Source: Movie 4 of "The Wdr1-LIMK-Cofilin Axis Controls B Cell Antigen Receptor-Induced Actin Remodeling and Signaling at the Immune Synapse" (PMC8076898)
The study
The authors place mouse B cells on surfaces or cells that engage the B cell antigen receptor, and test what the actin-severing protein cofilin and its regulators (Wdr1, LIM kinase, Cotl1) do in the actin cytoskeleton and in receptor signalling. They use siRNA depletion and a LIM kinase inhibitor, LIMKi3.

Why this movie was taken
It is the vehicle control for the LIMKi3 movie. A20 cells (a mouse IgG-positive B-lymphoma line) expressing F-tractin-GFP, which binds dynamically to filamentous actin, were pre-treated with DMSO for 1 h, then added to a glass coverslip coated with anti-IgG, which engages the receptor. The single greyscale panel shows GFP by TIRF microscopy (150X objective), so the signal comes from the cell-coverslip contact site; brighter means more labelled F-actin near the glass. Images were acquired every 1 s for 10 min; the file has 601 frames. No clock or scale bar is visible in the frames supplied. The file was matched by its number, as the frames carry no treatment label.

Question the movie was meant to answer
How do the contact area and the F-actin at the contact site behave over time in a control cell on anti-IgG?

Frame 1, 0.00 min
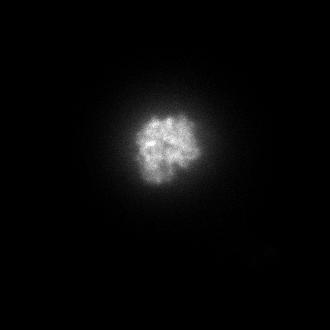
This A20 B cell is pressing its ventral membrane against anti-IgG, which binds and cross-links its IgG B-cell receptors. In B cells generally, receptor signalling through Syk, Btk and Vav activates Rac, and Arp2/3 then builds branched actin that pushes the membrane outward. The resting cortex, which fences receptors in, must be taken apart at the same time. Cofilin does much of this by severing old filaments, returning monomers and exposing new ends. LIM kinase switches cofilin off by phosphorylating Ser3, so the companion movie uses LIMKi3 to test whether spreading needs that restraint. This DMSO cell, with the regulation presumably intact, sets the baseline.

The cell has already landed and is probably early in spreading. Its footprint is compact, and F-tractin reports F-actin across nearly all of it, in patches and short bars, with no peripheral ring and no actin-poor centre. Such patches could be cortex, microvilli or ruffles flattened on the glass, or new assembly around receptor clusters; one frame cannot separate these. The margin is lobed, with a deep notch beside a dimmer lobe, suggesting that the membrane attaches unevenly, though the dim lobe could be either thinner in actin or less closely apposed.

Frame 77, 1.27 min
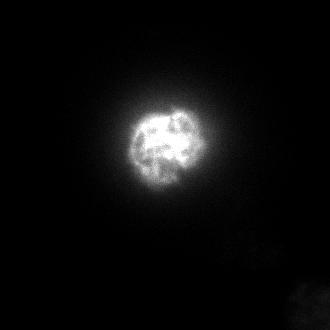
The B cell is spreading and has begun to sort its contact-site actin into an edge network and an interior one. Its footprint widens by roughly 15% in diameter, gradually and on most sides, which supports the earlier guess of early spreading. From about 0.85 min, F-tractin marks a thin, curved rim along one flank, with actin-poor pockets just behind it. Receptor-driven Arp2/3 assembly probably builds this rim and pushes the membrane over fresh anti-IgG, engaging more receptors. The pockets could be where cofilin has dismantled filaments, or where membrane has arched off the glass.

F-tractin also brightens strongly across the interior, so the centre is not yet clearing. New polymer and closer membrane apposition could both contribute, and saturation hides central detail. The notch narrows but persists beside the dim lobe, so spreading remains uneven. A second, much dimmer cell is settling nearby.

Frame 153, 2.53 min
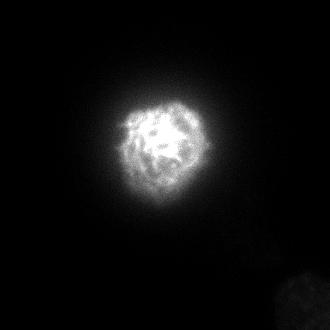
The B cell is extending a broad, thin sheet around a dense actin core, and this sheet now drives most of its spreading. The footprint gains roughly half in area, fastest after about 1.9 min. The growth is lopsided: the formerly dim lobe advances farthest, and the notch fills by about 2.1 min. That lobe was therefore a protruding front, not a stalled region, and its moderate F-tractin signal fits a sparse, newly built Arp2/3 network, though looser apposition could also dim it.

Behind this edge, actin-poor pockets now sit on several sides of the core, leaving a star-like mass with short spokes. Curved bands appear between core and margin, clearest along one flank. In B cells, formin-built arcs bundled by myosin II form mainly when the integrin LFA-1 is engaged as well, and are sparser on anti-IgM alone (PMC9142150), so buckled or older rim actin is at least as likely here. Cofilin probably recycles filaments to feed the edge, although the movie does not show it. A few short spikes project from the margin. The centre stays saturated and has not cleared; the dim neighbour's footprint is also growing.

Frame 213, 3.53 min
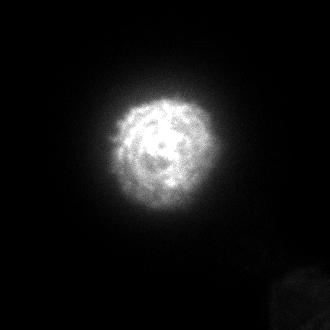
The B cell is now spreading on nearly all sides and arranging its contact-site actin into concentric zones. Its footprint gains roughly another third in area and becomes rounder, with the flanks catching up to the lobe that led before, so receptor-driven protrusion no longer depends on one front.

On one flank, a dim new sheet pushes out beyond the F-tractin-marked rim, which stays behind as an inner arc and shifts inward. Actin features behind the edge drift slowly inward in most other directions too. This favours old edge actin as one source of the arcs, carried by retrograde flow; myosin II bundling remains possible. By about 3.2 min such arcs nearly encircle a rounder core.

The pocket beside that arc fills by 3.53 min, while a crescent-shaped one persists, so actin loss or membrane lift-off there is reversible. Cofilin turnover could help remodel these zones, but F-tractin cannot show it. The core keeps a tiny persistent dim spot, not yet real central clearing. The dim neighbour goes on spreading at a nearly steady brightness.

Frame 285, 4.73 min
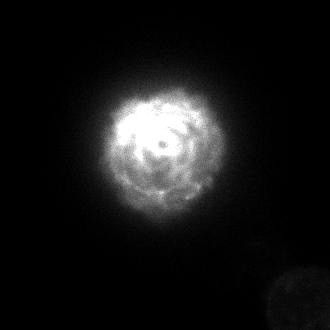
The B cell keeps spreading, more slowly, while it converts edge actin into inner arcs and dismantles older ones. Its footprint gains roughly a fifth to a quarter in area.

Around the core, the earlier arcs join by 3.9 to 4.1 min into a closed, straight-sided loop. The straight sides hint at tension, as in formin-built, myosin II-bundled arcs, but myosin is not labelled. The loop then opens at its tip from about 4.3 min and fades there, while one side drifts inward. Local disassembly, in which cofilin is a plausible actor, would explain the gap better than simple closure onto the core.

Meanwhile the rim at the margin at 4.13 min moves inward as a dim new sheet advances beyond it. This repeats the rim-to-arc conversion and strengthens the case for retrograde flow.

F-tractin saturates across one side of the core and out toward that flank, through assembly, inflow or closer apposition. The central dim spot persists slightly enlarged, while a second small gap fills, so broad central clearing has not begun.

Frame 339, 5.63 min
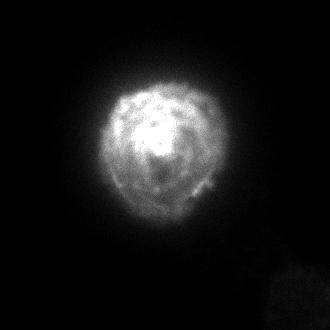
The B cell is still spreading about as fast as before, while it begins to thin actin between a compacting core and the margin. Its footprint gains about 15%, and the total contact-site F-tractin signal peaks near 5.3 min and then starts to fall. The saturated mass draws back from one flank, leaving a bright rim with actin-poor gaps behind it, and the zone beside the core dims. Net disassembly, with cofilin a plausible contributor, or inward flow could explain this; the unrelated dim neighbour fades by roughly a seventh too, so bleaching or focus drift probably adds to the dimming.

At the front, the inner arc fades by about 5.2 to 5.3 min as the sheet advances, and a thin new rim lies near the edge by 5.5 min. Rim renewal therefore accompanies continued advance, and actin behind the edge keeps drifting inward. One short, beaded bar stays almost stationary along a straightened margin, probably bundled actin where protrusion has stalled, perhaps anchored by adhesion.

The persistent dim spot nearly fills by 5.48 min, so no lasting central clearing has begun.

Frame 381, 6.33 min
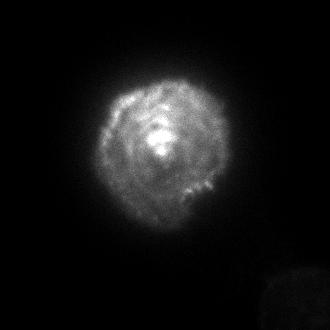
The B cell is now losing much of the excess actin around its core, while spreading continues more slowly. The footprint gains under a tenth in area, but the saturated F-tractin core shrinks to a small remnant, mostly after about 5.87 min. The core is eroded from its outside inward, so an actin-poor centre has still not opened, although its small dim spot faintly reappears near 6 min. Part of the fading is not this cell's biology: the dim neighbour loses about a seventh of its signal over the same minutes. The zone around the core loses nearly a quarter, however, and one flank's rim stays bright, so the cell is also redistributing actin. Net disassembly, with cofilin a plausible contributor, would do this and return monomers for edge growth; membrane lifting from the glass is an alternative.

That flank throws out short spikes by 5.87 min, then builds a smoother rim with a dimmer zone behind it, probably renewed Arp2/3-driven assembly. The inner arcs fade into a more diffuse network.

At the stalled margin, the beaded bar breaks into short stubs and the membrane between them draws inward, leaving a scalloped notch. This suggests local retraction against adhesion points, possibly under myosin II tension.

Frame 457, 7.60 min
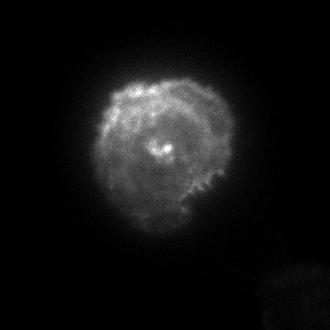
The B cell's spreading slows sharply while its actin sorts into a peripheral band and a sparser interior. Its footprint gains only about 7 to 8%. A broad arc emerges by 6.75 min across the better-labelled half of the contact and contracts: over the next 0.85 min it moves inward by roughly a seventh of its radius while the margin moves slightly outward. Retrograde flow therefore continues as advance slows, and a gap widens between arc and edge. The arc is probably older edge actin, perhaps bundled by myosin II.

Inside the arc, F-tractin falls and the core shrinks into a small hooked remnant. Central clearing is therefore under way, as a depleted zone around residual actin. The interior falls relative to the edge, so disassembly, probably aided by cofilin, seems to outpace assembly there; the dim neighbour fades until about 7.0 min as well, so bleaching or focus drift exaggerates the loss, and membrane lift-off may contribute.

The flank rim becomes diffuse by 6.97 min, sharpens again by 7.38 min and is patchy by 7.60 min, so edge assembly comes in pulses even with little net advance. At the notch, a comb of short spikes replaces the scattered stubs along the stalled margin. These could be retraction fibres held at adhesions or short protrusive bundles.

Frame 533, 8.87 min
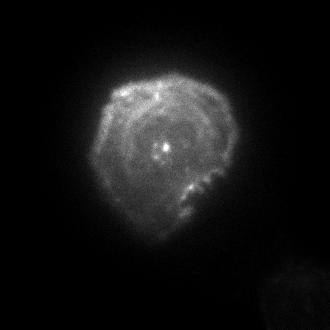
The B cell's margin now creeps outward slowly, but its contact-site actin keeps turning over and flowing inward, and ends in two concentric bands. The footprint gains only about 6%. The flank rim and its arcs blur by about 8.2 min while the notch stays crisp, so this is a change in the actin, not a loss of focus. The old arc slows and fades deeper in the contact, and a new one appears farther out and moves inward behind it. From 8.45 min a thinner F-tractin-marked rim separates from the interior band on the formerly saturated flank, with actin-poor gaps between them. This looks like another pulse of edge assembly, probably Arp2/3-driven, with older rim actin feeding successive arcs. By 8.87 min the arc curves around more of the cleared centre, extending down the side opposite the notch.

The central remnant repeatedly changes shape, ending as one bright focus with faint satellites. Its persistence suggests local assembly balancing disassembly, although a slowly eroding actin knot is possible.

The margin becomes more angular and the dim lobe tapers, suggesting tension between attachment points. The short spikes along the notch persist and brighten in places, consistent with adhesion there. Neither myosin nor adhesions are labelled.

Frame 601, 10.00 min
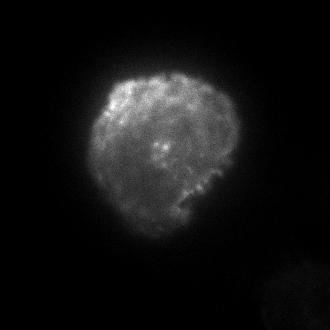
The B cell keeps creeping outward, by about another 5% in area, so its spreading is slow but has not clearly stopped, and it keeps rebuilding actin inside the footprint. The tapered lobe blunts and the outline rounds, so the tension suggested earlier has eased or shifted.

Edge assembly pulses again. By 9.25 min a thin F-tractin-marked rim stands outside an actin-poor gap on the actin-rich side; the gap fills by 9.82 to 10.00 min, leaving a broad, patchy band concentrated on one flank. Meanwhile the smooth inner arc breaks up and inward movement becomes slower and less consistent around the cell, so the two-band pattern was transient. Arp2/3-driven assembly probably outpaces disassembly at that flank, while severing, plausibly by cofilin, keeps the rest sparse.

The central focus stays in place and bright until the last few seconds, then dims beside a second weak spot, so it is still turning over or finally eroding. From about 9.0 to 9.5 min a small actin punctum drifts from the neighbouring margin toward the notch. Along the notch, the stubs partly join into a thin bar, probably bundled actin at a pinned edge. Overall, this control cell spreads fast, slows from about 6 min, and clears its centre incompletely.

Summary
Anti-IgG cross-links the B cell's receptors. In B cells generally, the resulting signalling drives Arp2/3-built actin that pushes the edge over more antigen, while cofilin severs old filaments and recycles monomers. Here only F-actin near the glass is labelled, so these molecular roles are inferred. At 0 min the cell has a compact, patchy footprint. By 2.53 min a thin sheet spreads around a dense core, and from about 3 min rims left behind by new sheets become inner arcs that move toward the centre, so actin flows inward as the edge advances. Spreading stays fast until about 5.6 to 6 min, then slows. The core shrinks mostly between 5.87 and 6.33 min, and by 7.60 min a sparser interior surrounds a small remnant. Rims then form and blur repeatedly, ending at 10 min as a patchy band on one flank. Net disassembly, with cofilin plausible, is a good explanation for the interior's loss relative to the edge. It does not account for all the dimming: an unrelated dim neighbour fades by about a third between 5.3 and 7.0 min and then partly recovers along with this cell, which points to a shared focus or illumination change, perhaps with bleaching.

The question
The movie answers this clearly for one cell, but only partly for control cells in general. The contact area roughly doubles by 2.53 min, reaches about fourfold by 5.63 min and just over fivefold by 10 min. It still grows by 10 to 12% between 7.60 and 10.00 min, so spreading slows but has not clearly stopped. Contact-site F-actin brightens across the footprint (2.53 min), peaks in total near 5.3 min around a dense core with arcs, then falls most strongly in the interior, leaving an asymmetric peripheral band and a residual focus (7.60 and 10.00 min). Clearing is incomplete: around the focus, the interior is only slightly dimmer than the band's average. A20 cells on anti-IgG can form a dense peripheral ring around an actin-depleted centre (PMC6591008). The control-siRNA cell of the same study also spreads widely and keeps some central actin at 10 min. Saturation prevents measuring peak F-actin. This movie alone cannot show what LIM kinase or cofilin contributes; the paired LIMKi3 cell stays small for its 10 min, but that is one cell against one.

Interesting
Edge rims form in pulses, very roughly once a minute after 6 min, and shed arcs that contract inward even as advance slows. Between 3.5 and 7.6 min the inward drift is about a tenth to a seventh of the final cell radius per minute, and it weakens later. I am fairly sure of the rims and the flow, less sure of what drives them. In A20 cells on anti-IgG, flow at the edge is about 2.5 µm per minute and nearly stops when Arp2/3 is inhibited (PMC6591008); myosin II or formin inhibition with speckle tracking would separate pushing from pulling here.

The straightened margin carries a bar that breaks into stubs from about 5.9 min, becomes a comb, and partly rejoins more than once by 10 min. Adhesions may pin a retracting edge. The pattern is clear, but the cause is a guess. Imaging integrin or talin beside F-tractin, interference reflection for membrane height, and blebbistatin would help.

A small central actin focus outlasts the core, changing shape almost in place. It could be actin renewed around gathered receptors or at antigen-internalisation sites, or a slowly eroding knot. Persistence is certain, but function is not. Labelled anti-IgG, WASp or clathrin imaging, and photobleaching recovery would separate these.

